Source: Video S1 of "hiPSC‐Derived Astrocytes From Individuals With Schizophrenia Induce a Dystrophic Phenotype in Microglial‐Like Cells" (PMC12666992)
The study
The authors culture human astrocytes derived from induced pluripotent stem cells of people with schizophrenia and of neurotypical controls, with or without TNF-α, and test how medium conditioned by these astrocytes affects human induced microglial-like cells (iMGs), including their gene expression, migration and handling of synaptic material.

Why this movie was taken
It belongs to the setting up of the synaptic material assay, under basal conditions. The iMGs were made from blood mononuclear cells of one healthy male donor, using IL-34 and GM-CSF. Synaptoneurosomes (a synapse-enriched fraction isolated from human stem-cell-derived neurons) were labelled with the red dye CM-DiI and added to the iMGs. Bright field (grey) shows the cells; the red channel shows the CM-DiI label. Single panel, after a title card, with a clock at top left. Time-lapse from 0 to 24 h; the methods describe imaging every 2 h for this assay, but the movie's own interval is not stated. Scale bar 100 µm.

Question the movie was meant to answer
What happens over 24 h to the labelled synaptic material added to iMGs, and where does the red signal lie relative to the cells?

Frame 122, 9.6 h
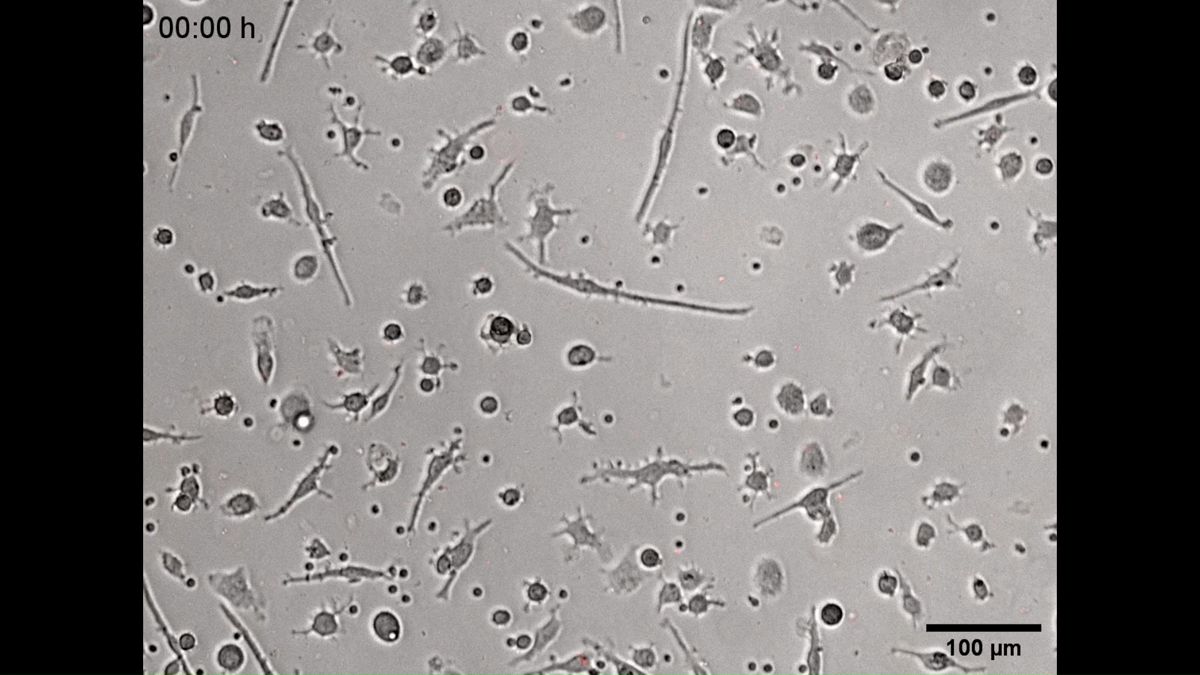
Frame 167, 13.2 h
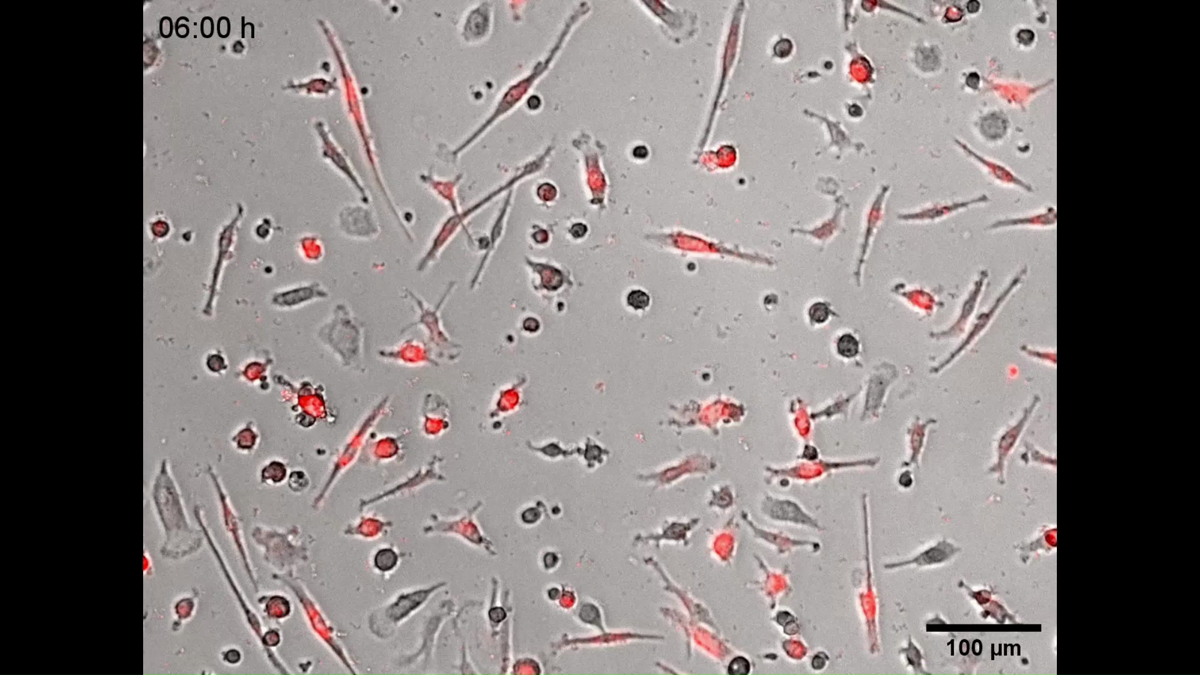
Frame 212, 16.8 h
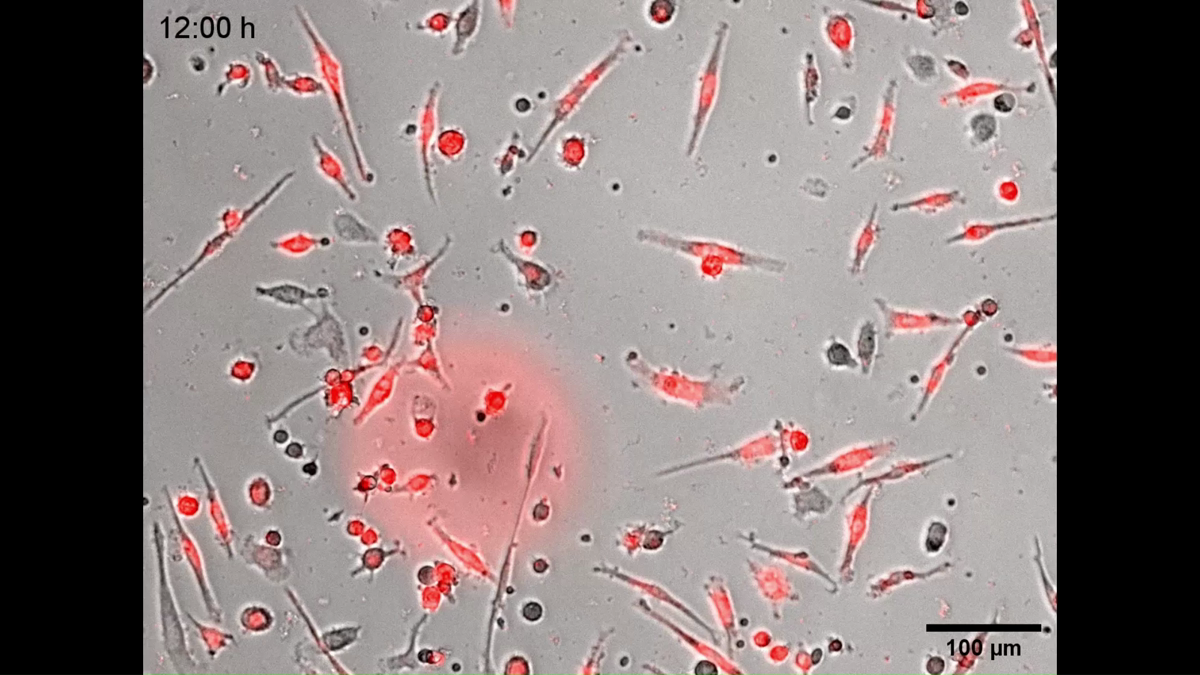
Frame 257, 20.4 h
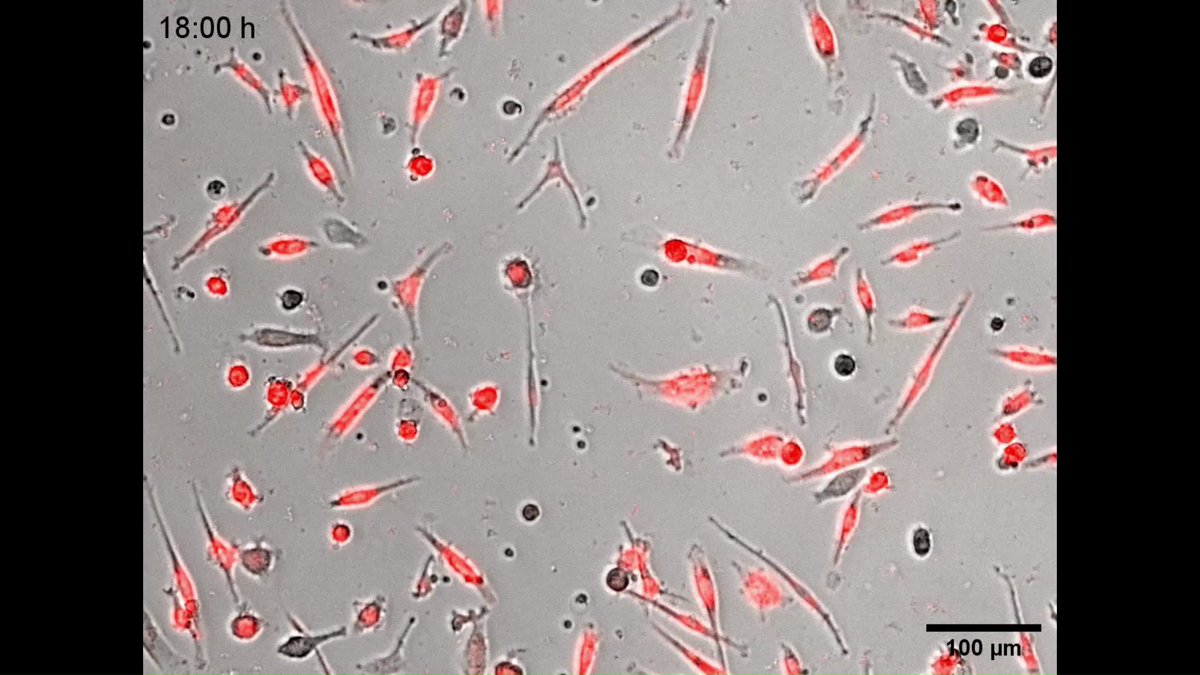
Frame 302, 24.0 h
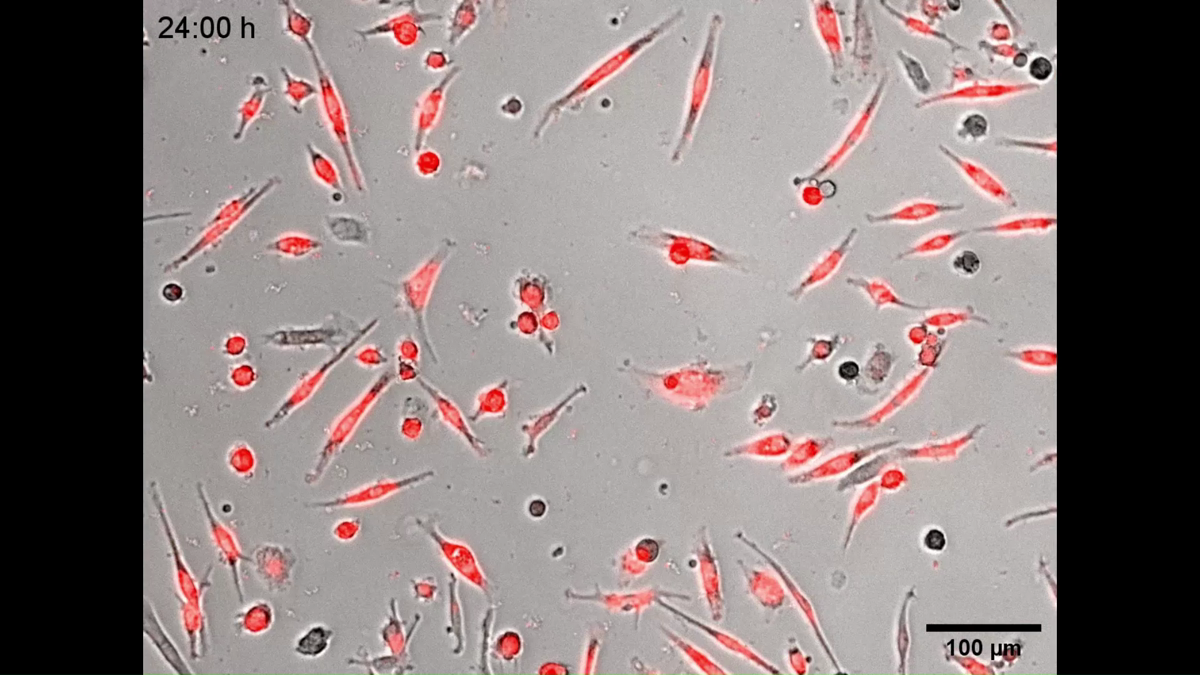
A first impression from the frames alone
A loaded iMG may divide: one spread cell is replaced by an equal bright doublet, then by two elongated cells. Seen: one labelled fan-shaped cell at 14:00 h gives way at about the same place to two touching, round, equally bright bodies at 16:00 h. At 18:00 h two labelled spindles lie close by. Another equal doublet at 14:00 h is followed by an extra spindle near its position. Inference: rounding, a symmetric pair and respreading is the sequence expected of mitosis, and an even dye split would fit. Monocyte-derived cells are usually thought to divide little, although CSF1R ligands and GM-CSF can support proliferation. If division occurs, it would dilute label per cell and contribute to the plateau, which the notes attribute only to uptake, digestion and prey supply. Two unrelated rounded cells meeting between 2 h frames is the main alternative.

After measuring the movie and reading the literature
Loaded microglia-like cells may divide, sharing their cargo
In one film of human microglia-like cells eating red-labelled synaptic material, one cell is replaced in place by two equal round cells that then flatten again, with three weaker cases elsewhere, which probably means a few loaded cells divide, though no nucleus was imaged to prove it.

No nuclei were imaged and images are 2 h apart (13 time points), so mitosis cannot be proved from this file. What can be asked is whether one cell becomes two.

In the main event it appears to. A fan-shaped labelled cell keeps its place from 8 to 14 h. At 16 h it is gone and two touching, equal round cells sit about 16 µm away. At 18 h two labelled spindles lie there, and both persist to 24 h. The pair's halves differ by less than 5% in area and red. Total red is kept (74 to 72 display units) while labelled area falls from 1040 to 597 pixels. That combination occurred in 0 of 178 tracked steps of slow single cells, although that set under-samples cells that move and round up.

Three other candidates are weaker. A spindle becomes a pair at 14 h and two spindles at 18 h, but a fibre hides part of the step between. A stationary cell rounds up and becomes two in place, with diameters near those expected from halving a sphere, but the products were not seen to flatten and one leaves. A fourth pair, at 10 h, is not found again. So the full sequence is open to view in 1 of 4 candidates.

Some measurements weaken the case. Agreement of red totals is not specific: 20 of 54 cells match the main pair within 20%. The second pair's halves differ by 17%. The closeness of pairs to earlier cells was computed at sites chosen beforehand.

Division remains the best explanation of the main event (about 75%). The rivals are two cells meeting, or a loose pair drifting while the fan shrinks into a neighbour. The second needs the fan to lose half its red in 2 h, seen in 0 of 100 tracked steps from 8 to 18 h.

The source paper uses this movie only to show uptake. It reports KI67 in about 13% of these cells in control conditioned medium and MKI67 mRNA, but its uptake figures show no division of loaded cells. Macrophage-like cells are known to share beads at division, and a human monocyte subset proliferates. This is a new case of a known kind, from one field of one donor.

The suggested effect on the plateau is not supported: uptake slows but still rises, and the index is a ratio of areas within each cell. A nuclear dye with 5-10 min imaging, or EdU, would decide the matter.

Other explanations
1. Two separate cells meet and round up (about 10%). For: round bodies often cluster; nearest-neighbour displacement reaches 44-55 px per 2 h at the 90th percentile; red match is not specific. Against: the fan must vanish at the same time, and the pair must be equal.
2. One mobile round pair moves between sites (10, 12, 14, 16 h) and the fan shrinks into the spindle at (920,250) (about 8%). For: cell numbers balance if one cell enters from the right edge or the fibre; two round bodies are seen at (970-988, 310-318) at 12 h; the 10 h pair does disappear. Against: the fan would fall from 74.4 to 34.4 in 2 h; a fall to 0.55 or less occurred in 0 of 100 tracked steps from 8 to 18 h, and 4 of 178 overall. The 12 h bodies are unequal in red.
3. Cell death, fragments or attached dead cells (about 4% for the main event). Against: both products flatten and persist to 24 h. Open for the 10 h and south-west pairs.
4. A dividing cell that is not an iMG (about 5%, overlaps with division). No lineage marker in the movie; S4 shows marker staining of parallel cultures; shape and uptake match neighbours.
5. Segmentation, drift or compression (<1%): bright-field outlines are themselves double.

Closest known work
Nearest opened: PMC2535564 (passages). Dividing J774 mouse macrophage-like cells, filmed every 4 min, share ingested beads as chance predicts; division of primary macrophages with cargo was seen but rarely. Same: phagocyte division with cargo. Differs: mouse line, countable beads or yeast.
PMC12666992 (source, opened): same cells and assay, KI67+ iMGs, no division of loaded cells.
PMC2688256 (opened, passages): human monocytes are commonly considered non-proliferating, but a subpopulation proliferates in vitro, for example with M-CSF. PMC3568045 (opened, passages): IL-34 acts through the M-CSF receptor.
PMC11711251, PMC8063054, PMC4444822 (opened, searched for proliferation words): no iMG division in the passages returned.
PMC3430961 (title and abstract only): filmed macrophage mitosis with Candida.
Left as new: a probable division of a human IL-34/GM-CSF iMG carrying synaptic label, with near-equal split, in 1 full case plus 3 partial ones.

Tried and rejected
Automated search for touching equal round red pairs: finds the 10, 14 and 16 h pairs but also clusters and single cells split by the watershed; not used as a rate. The 16 h pair near (868,483) was rejected: a labelled spindle was already there and the source of the extra cell was not traced. Red-sum matching as proof was rejected: 12-20 of 45-59 objects match by chance. Plateau claim: field red still rises from 3.7 at 14 h to 4.9 at 22-24 h, with a dip at 20 h in which the median tracked cell also falls to 0.91, so display or focus is likely; the paper's index also keeps rising. Four candidates cannot shape the curve.

